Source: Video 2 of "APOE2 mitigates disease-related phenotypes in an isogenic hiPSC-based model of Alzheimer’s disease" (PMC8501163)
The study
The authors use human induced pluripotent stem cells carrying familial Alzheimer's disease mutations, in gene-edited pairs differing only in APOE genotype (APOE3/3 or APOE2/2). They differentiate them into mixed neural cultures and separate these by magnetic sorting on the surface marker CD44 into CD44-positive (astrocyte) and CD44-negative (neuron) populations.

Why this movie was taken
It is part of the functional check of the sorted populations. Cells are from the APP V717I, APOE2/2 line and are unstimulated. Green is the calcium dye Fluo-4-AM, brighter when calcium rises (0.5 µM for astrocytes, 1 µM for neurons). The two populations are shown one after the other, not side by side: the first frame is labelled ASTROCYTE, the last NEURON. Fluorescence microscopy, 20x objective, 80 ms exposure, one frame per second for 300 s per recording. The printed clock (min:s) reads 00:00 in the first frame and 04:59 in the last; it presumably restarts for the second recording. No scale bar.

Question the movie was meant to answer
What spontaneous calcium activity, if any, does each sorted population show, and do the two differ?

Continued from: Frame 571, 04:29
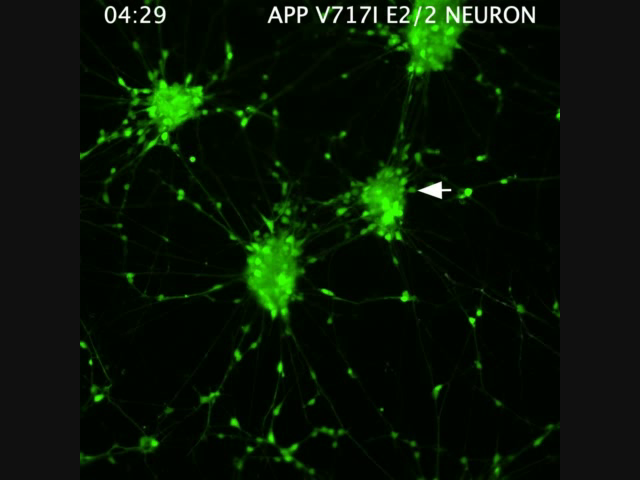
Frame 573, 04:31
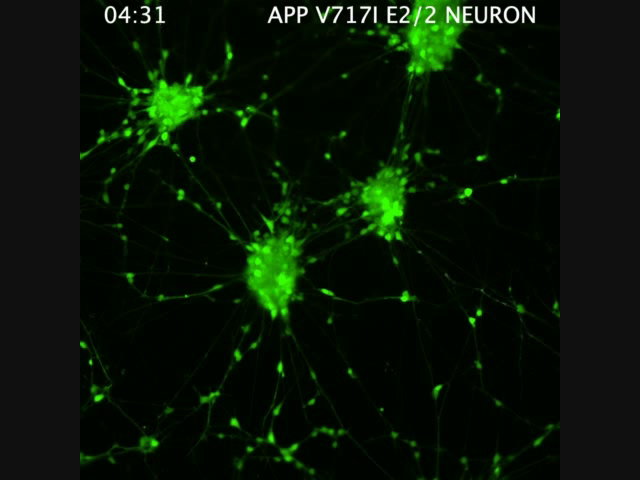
The neurons show no clear calcium change over these two seconds. The four clusters and the bodies along the neurites hold their Fluo-4 level, the first arrowed neuron is between pulses, and the small round neuron outside the upper-left cluster is as bright at 04:31 as at 04:29. Its second slow rise has not yet begun to recover; since the first one did, prolonged depolarisation or sustained release is likelier than failing clearance, though two more seconds add little.

The authors' second arrow has now gone, and the cell it marked at the edge of the right-hand central cluster is dim. While marked, this cell was active: small rises near 01:07 and 01:17, a clear pulse at 01:47, a raised period from 02:11 to about 02:45, and only weak blips afterwards. None of these kept time with the first arrowed neuron, whose pulses recurred throughout. The two marked neurons therefore appear to fire independently, with no evidence here of shared synaptic drive.

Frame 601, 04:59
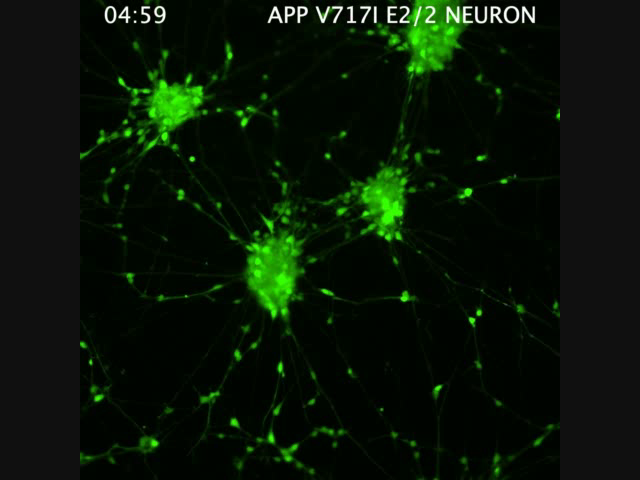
The first arrowed neuron fires once more, doubling in brightness at 04:43 and clearing by about 04:59, so it stays active to the end: thirteen pulses, 16 to 36 s apart. The small round neuron outside the upper-left cluster remains high but passes its peak near 04:37 and has lost about a third of its rise by 04:57. The recording ends before it recovers, yet the beginning of a decline, like its earlier recovery, favours a slow physiological transient over early death. The spindle-shaped cell at the cluster's edge is back at rest by about 04:37, and the clusters still show no shared rise.

Across both recordings, spontaneous activity is local. In the astrocyte sheet one slender cell pulses six times, and three arrowed cells each show one clear transient. Among the neurons, one marked cell pulses throughout, another fires in episodes, a long neurite brightens about every 26 s, and a few cells show slow, reversible rises. Neither population produces a visible wave or network burst. The neurons show more recurrent activity per visible cell, while astrocyte-like cells mostly give isolated events. One field each, different dye loading and compressed video still leave the size of that difference, and any effect of genotype, unestablished.

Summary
The CD44-sorted astrocytes form a crowded sheet that mostly holds calcium at rest, probably because unstimulated cells make too little IP3 to trigger store release while pumps balance the leak. Single cells break this quiet. The three cells the authors arrow each show one clear transient: a flat cell rises abruptly at 03:22 and clears by 03:36, a small cell rises by 04:36 and clears by 04:48, and a rounder cell rises more slowly to a peak at 04:48. One slender cell with thin processes at both ends pulses six times, at about 00:52, 02:22, 03:22, 03:56, 04:06 and 04:58. Neighbours never visibly follow.

The CD44-negative neurons gather into four clusters joined by neurite bundles. The first arrowed neuron pulses thirteen times, 16 to 36 s apart from 00:03 to 04:43, each time rising within a few seconds, often to about double, and decaying over 10 to 20 s; this probably reflects calcium entry during firing bursts. The second arrowed cell has small rises near 01:07 and 01:17, a pulse at 01:47 and a raised period from 02:11 to about 02:45. A long thin neurite crossing much of the field brightens along its length about every 26 s. Two cells by the upper-left cluster change slowly: one at its edge is raised from about 01:23 to 04:30 with a dip near 02:00, and a round cell just outside rises twice, recovering fully from the first rise and only partly from the second. The clusters never visibly brighten together. In both populations the activity is local.

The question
The movie answers largely. Both populations show spontaneous calcium activity, and the patterns differ. The astrocyte sheet gives isolated single transients in a few cells (03:22, 04:36, 04:48), with only the slender cell, whose identity is unproven, repeating. The neurons show recurrent, abrupt pulses in marked single cells and along a long neurite through the whole five minutes, plus slow rises lasting a minute or more. That favours more frequent activity among the neurons, but its size can't be established: there is one field each, dye loading differs, clusters hide single cells, and compression blurs small changes, so weak activity is probably undercounted. APOE genotype is not compared.

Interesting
1. The slender cell pulses six times inside a quiet sheet, its body and both thin processes lighting within about two seconds. It could be a residual neuron, an immature cell or an unusually excitable astrocyte. The recurrence is certain; the shape, speed and a pair of pulses 10 s apart lean toward a neuron, but that is a guess. Staining the same cell for CD44, GFAP and MAP2, and blocking firing with tetrodotoxin or emptying stores with cyclopiazonic acid, would help separate these.

2. The round neuron's calcium climbs slowly twice, recovers by about 02:50 the first time and has begun to fall by 04:57 the second. Prolonged depolarisation or sustained release fits better than early death. The two rises are clear; their cause is a guess. Slow transients that resist tetrodotoxin and depend on metabotropic glutamate receptors occur in striatal neurons and astrocytes (PMC3893197), so blockers of those receptors, of calcium channels and of spikes would test it.

3. The first arrowed neuron and the long neurite both repeat every 16 to 36 s, yet they don't keep time with each other or with the second arrowed cell, and the clusters show no shared burst. Probably each cell fires from its own excitability while synapses are sparse or immature. I am fairly sure of the independence of these three and moderately sure there was no large shared burst. Faster confocal imaging, electrode-array recording, synaptic staining and blocking synaptic receptors would test this.

